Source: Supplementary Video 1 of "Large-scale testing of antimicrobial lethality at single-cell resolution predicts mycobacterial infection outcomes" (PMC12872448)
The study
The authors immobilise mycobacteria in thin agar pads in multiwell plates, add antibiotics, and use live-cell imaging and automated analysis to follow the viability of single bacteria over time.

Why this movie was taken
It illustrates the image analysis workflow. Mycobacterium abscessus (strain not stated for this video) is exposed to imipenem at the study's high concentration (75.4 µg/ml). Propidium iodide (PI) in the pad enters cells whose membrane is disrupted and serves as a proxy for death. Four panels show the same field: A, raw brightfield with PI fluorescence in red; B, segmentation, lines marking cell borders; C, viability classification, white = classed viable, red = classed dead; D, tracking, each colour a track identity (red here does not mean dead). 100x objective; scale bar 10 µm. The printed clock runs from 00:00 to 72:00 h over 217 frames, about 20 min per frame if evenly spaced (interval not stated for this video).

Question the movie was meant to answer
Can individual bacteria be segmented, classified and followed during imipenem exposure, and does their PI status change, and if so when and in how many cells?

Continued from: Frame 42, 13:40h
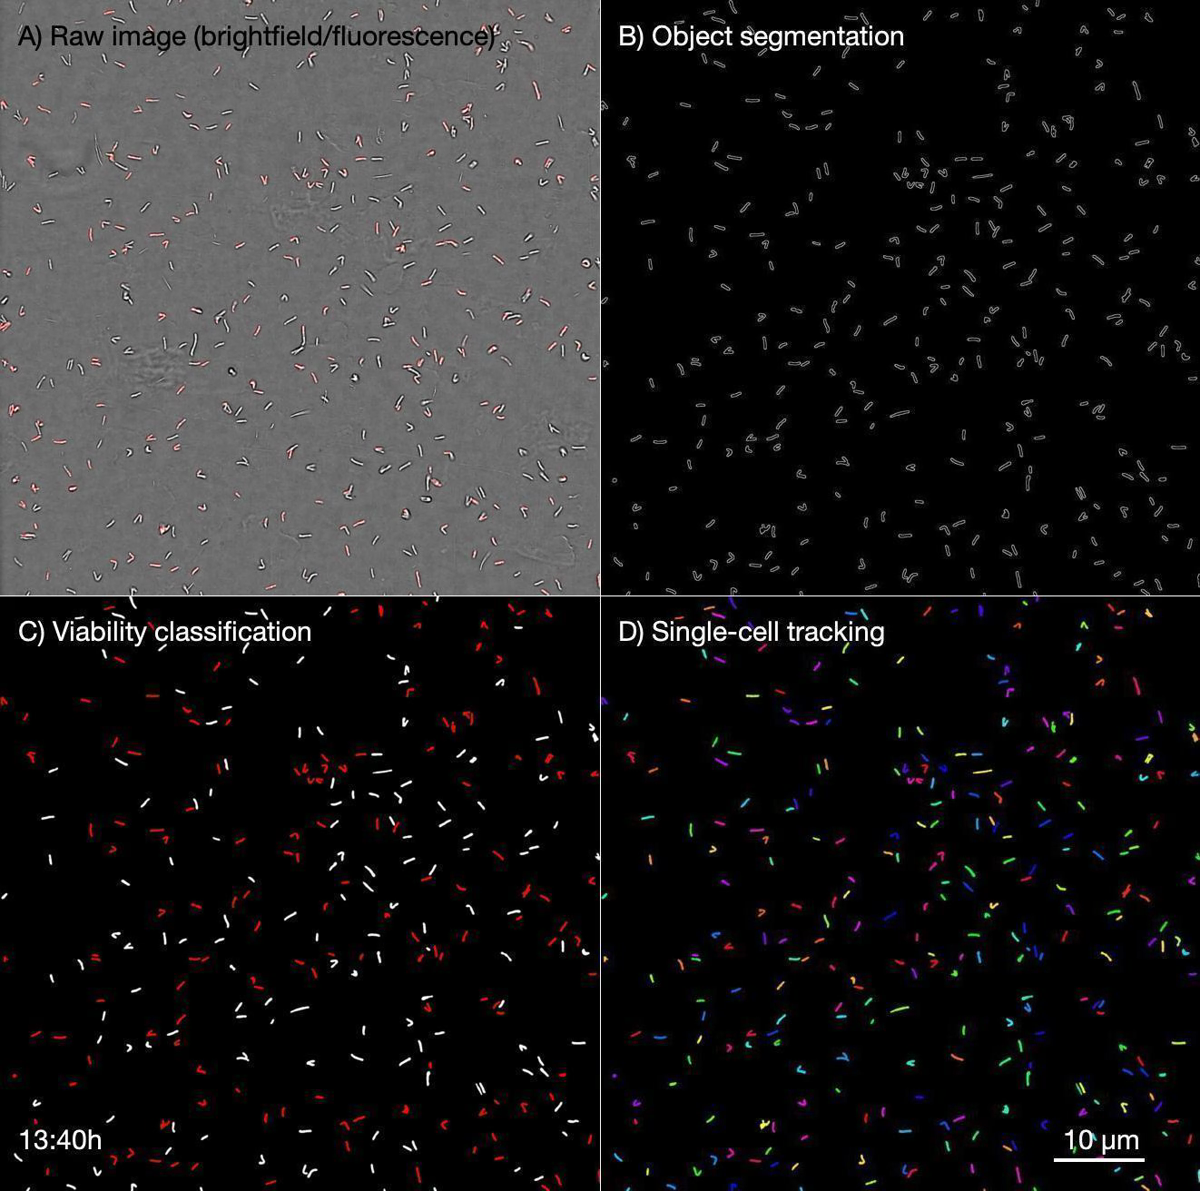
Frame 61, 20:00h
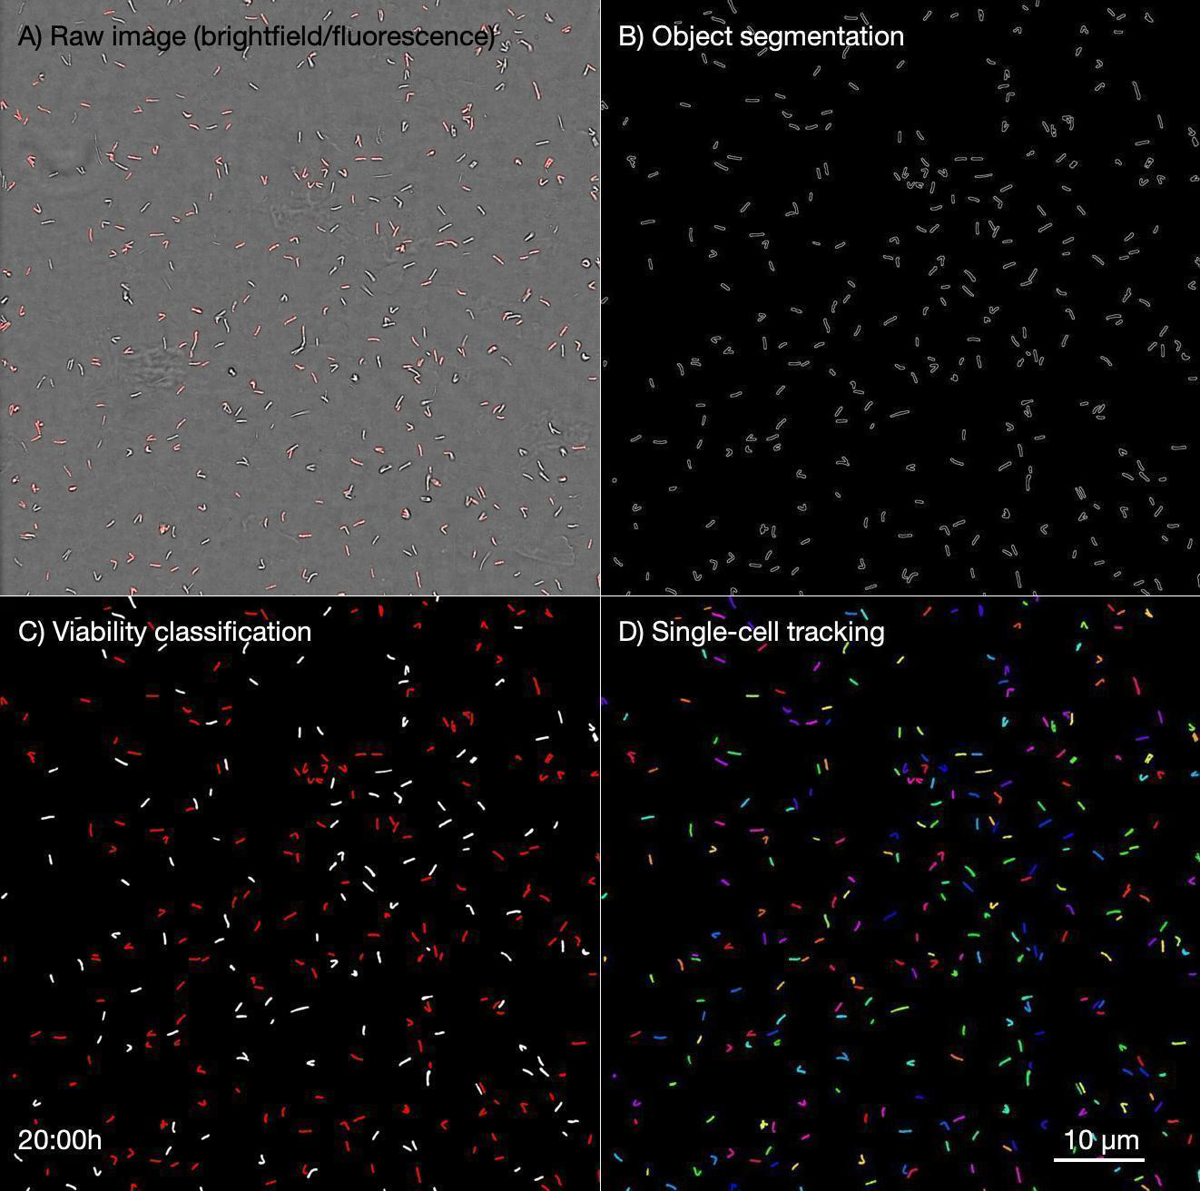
Membrane failure continues at a low rate: cells classed dead rise from about 133 to roughly 155, now somewhat over half of those classified. The new deaths appear a few at a time, with no burst. Survivors' risk is at most modestly lower than in the previous six hours, so killing is slow but has not stopped. This fits cells accumulating wall damage at different rates, though delayed failure from earlier injury could continue even if imipenem is losing activity.

The filament left of centre shows what continued growth leads to. It lengthens to about three times its starting size by 17:40 h, then lets PI in at about 18:00 h, and stops lengthening. PI fills its two ends while the middle stays fainter, so internal septa probably split it into compartments that failed separately. It does not burst.

The second of two rods lying end to end beside the early-dying patch now admits PI, about 15 hours after its partner. If they are sisters, a shared origin did not fix the time of death. Several rods just below them still exclude PI, so the patch's boundary has shifted only slightly.

The other PI-negative cells show no further elongation or division, as expected for prolonged growth arrest. Whether they could regrow without drug remains untested.

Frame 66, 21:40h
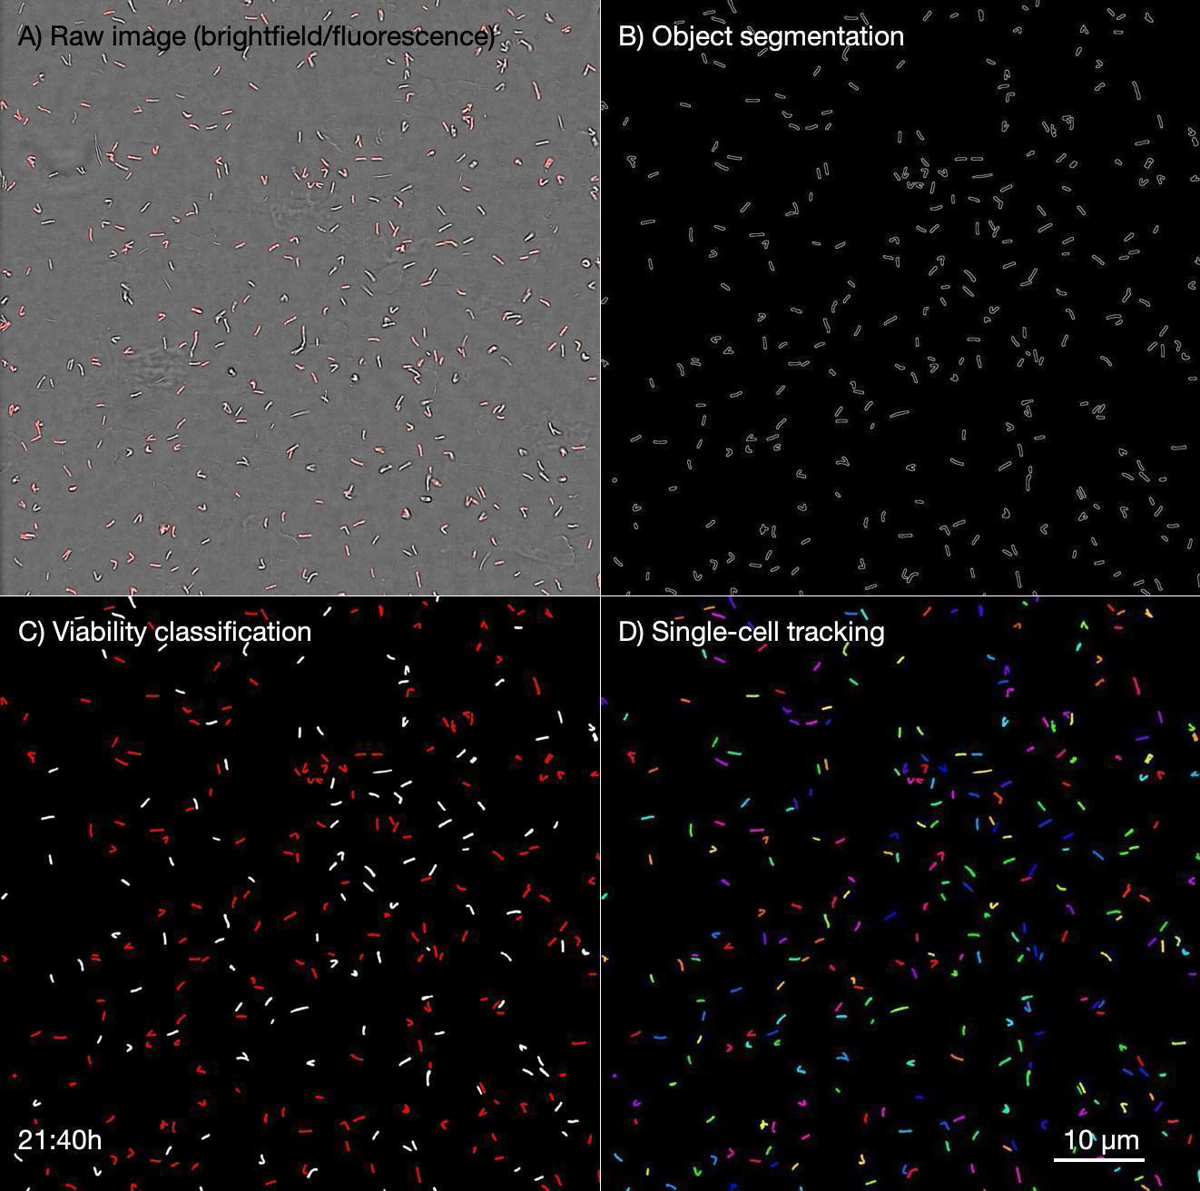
Membrane failure continues as a slow trickle: only a handful of rods become newly PI-positive in 100 minutes, leaving somewhat over half of the classified cells dead. The clearest new deaths are separate rods in the left half of the field, and they turn at different times. One in the upper left fails after 21:00 h, joining two close neighbours that were already PI-positive. Its delay shows that close neighbours, presumably exposed to similar drug, can differ by hours in when their membranes give way. Wall damage probably reaches a critical level cell by cell, though so few events cannot show whether the death rate has changed.

Most PI-negative rods right of centre still keep their membranes intact beside the early-dying patch. Survivors show no clear elongation or division, so there is no sign of regrowth, as might be expected if imipenem activity had fallen far enough and the cells could recover. Dead cells keep their outlines, still without visible lysis.

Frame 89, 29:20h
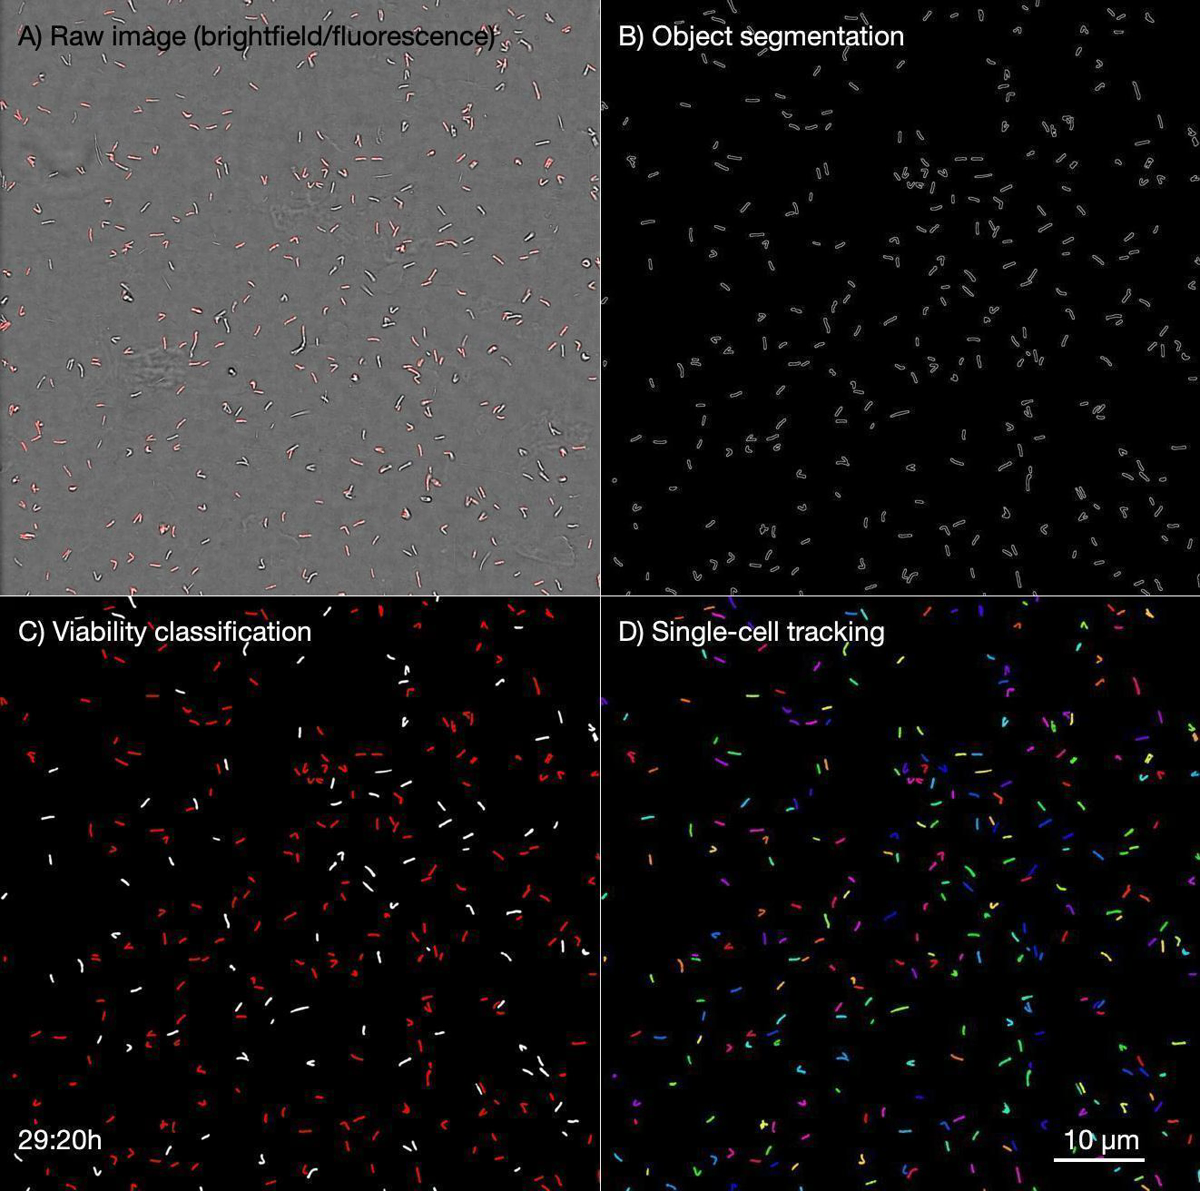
Membrane failure continues, somewhat more slowly: about 19 more classified cells admit PI over nearly eight hours, against about 23 in the shorter interval before 20:00 h. Roughly two-thirds of the classified cells are now dead. Each survivor's risk has fallen a little, though the numbers are too small to be sure. The remaining cells are probably enriched for those that accumulate wall damage slowly, although declining imipenem activity could also reduce the risk.

New deaths remain scattered. The last PI-negative rod in an arc of cells at upper left now joins its PI-positive neighbours. Many rods right of centre, near the early-dying patch, still exclude PI.

Survivors show no clear elongation or division after more than 29 hours, in contrast to the lengthening of the first hours. Residual drug, lasting injury or poor growth conditions in the pad could hold them arrested; without an untreated control, these cannot be separated. Dead cells keep their outlines, so permeabilisation still occurs without visible lysis.

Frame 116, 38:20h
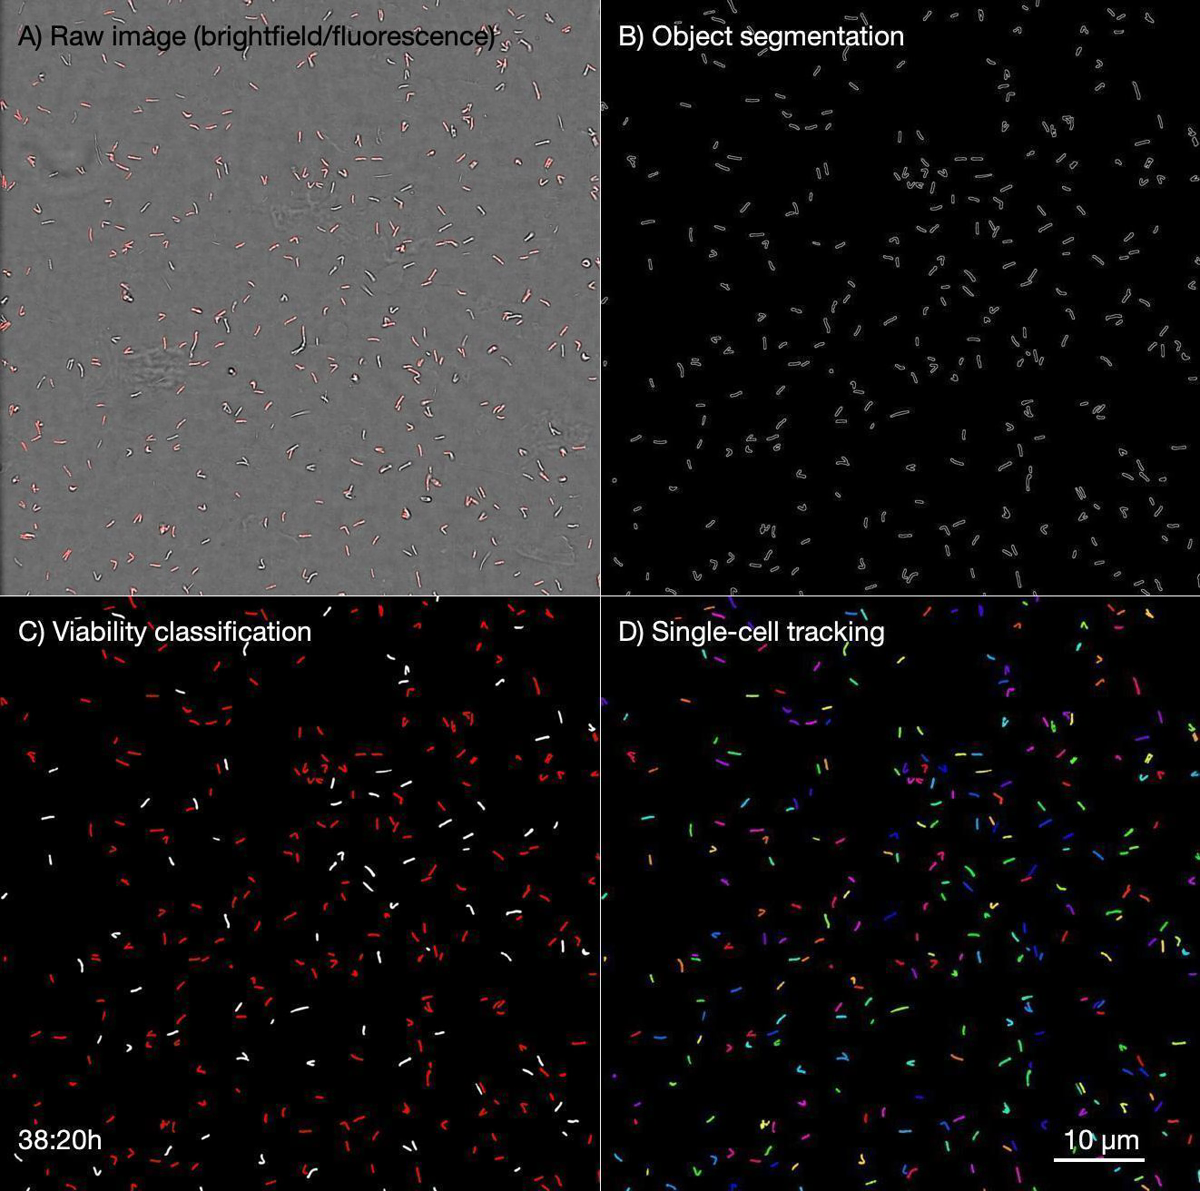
Membrane failure has slowed to a sparse trickle: about 11 classified cells admit PI over nine hours, against about 19 in the shorter interval before, the lowest risk per survivor so far apart from the first hour. About seven-tenths of the classified cells are now dead. Those left are probably the slowest to accumulate wall damage, although fading imipenem would look the same.

New deaths include a rod just above the early-dying patch, whose close neighbour had failed about 11 hours earlier, and a cell in the upper right, while many rods just below and right of that patch still exclude PI. A small cluster left of centre, absent from the classified set, also takes up more PI, so its losses go uncounted. One object near the lower right flips between the dead and viable classes; two closely parallel rods lie there, so changing outlines or a signal near the threshold are likelier than membrane resealing.

After 38 hours, survivors still neither elongate nor divide visibly. Intact membranes therefore persist without visible growth, but PI cannot show whether these cells could recover. Dead cells keep their outlines.

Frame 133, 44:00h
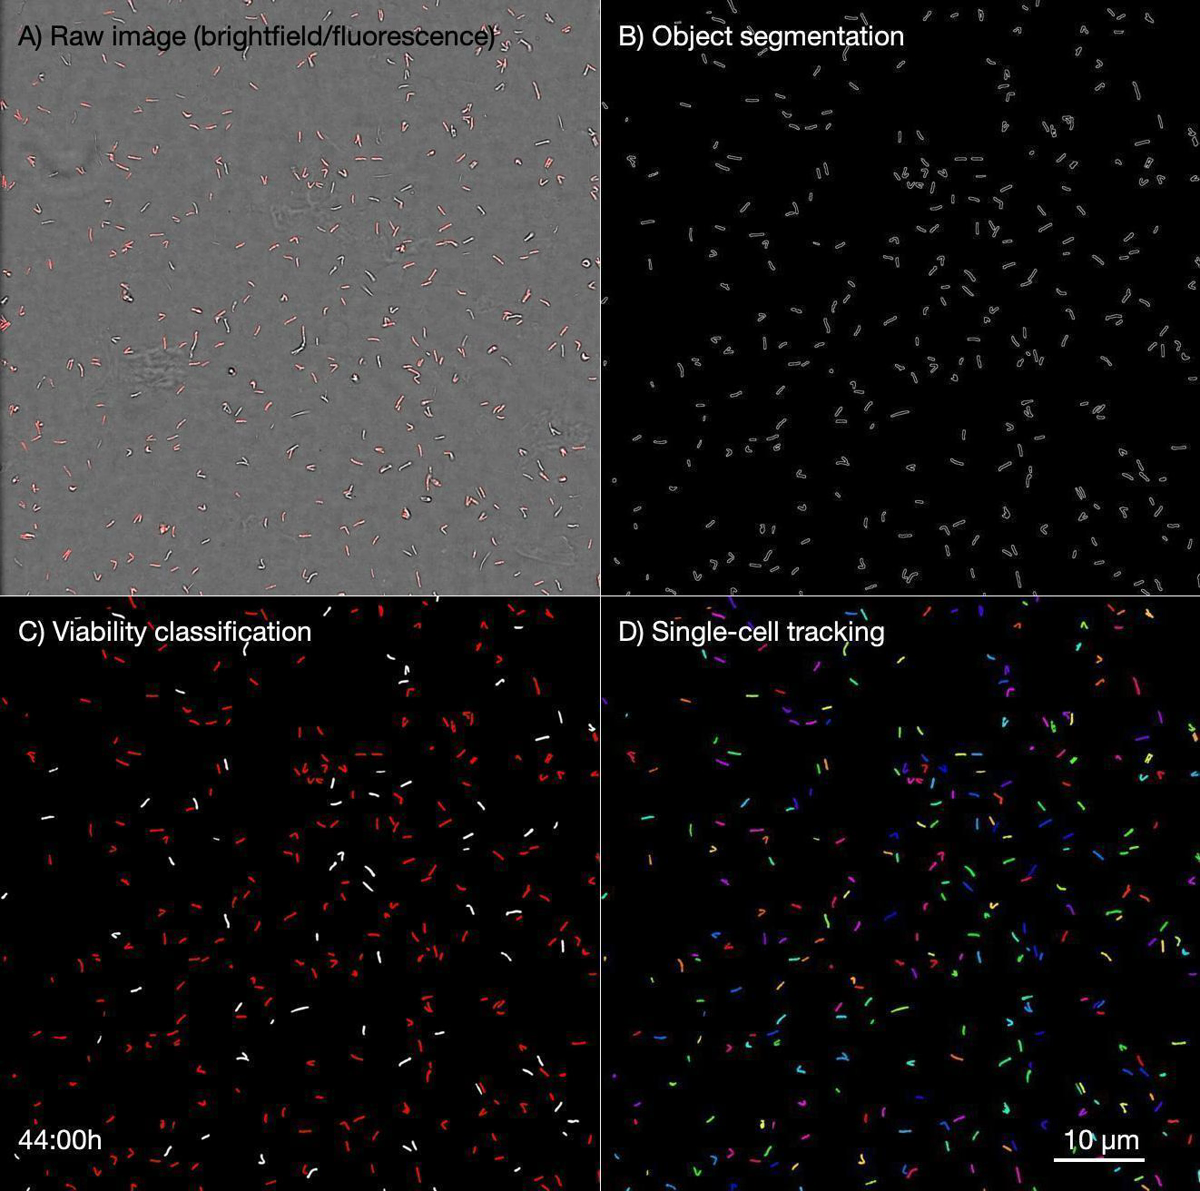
Membrane failure continues, now perhaps a little faster: roughly 10 to 15 classified cells admit PI in under six hours, against about ten in the preceding nine. The numbers are small, but they argue against my picture of a steadily fading trickle. Cells that tolerated wall damage for nearly two days are evidently not permanently protected. Delayed failure from earlier injury, residual imipenem or prolonged stress in the pad could each cause these late losses.

Several new deaths are among the rods below and to the right of the early-dying patch, so part of that resistant neighbourhood is now giving way. Others are isolated cells near the left side of the field. They do not all turn at once, which favours cell-by-cell failure over a sudden shared shock. Other rods in the same areas still exclude PI.

Survivors show no clear elongation or division, so growth remains apparently arrested without visible recovery. Newly PI-positive cells keep their outlines, again indicating permeabilisation rather than bursting.

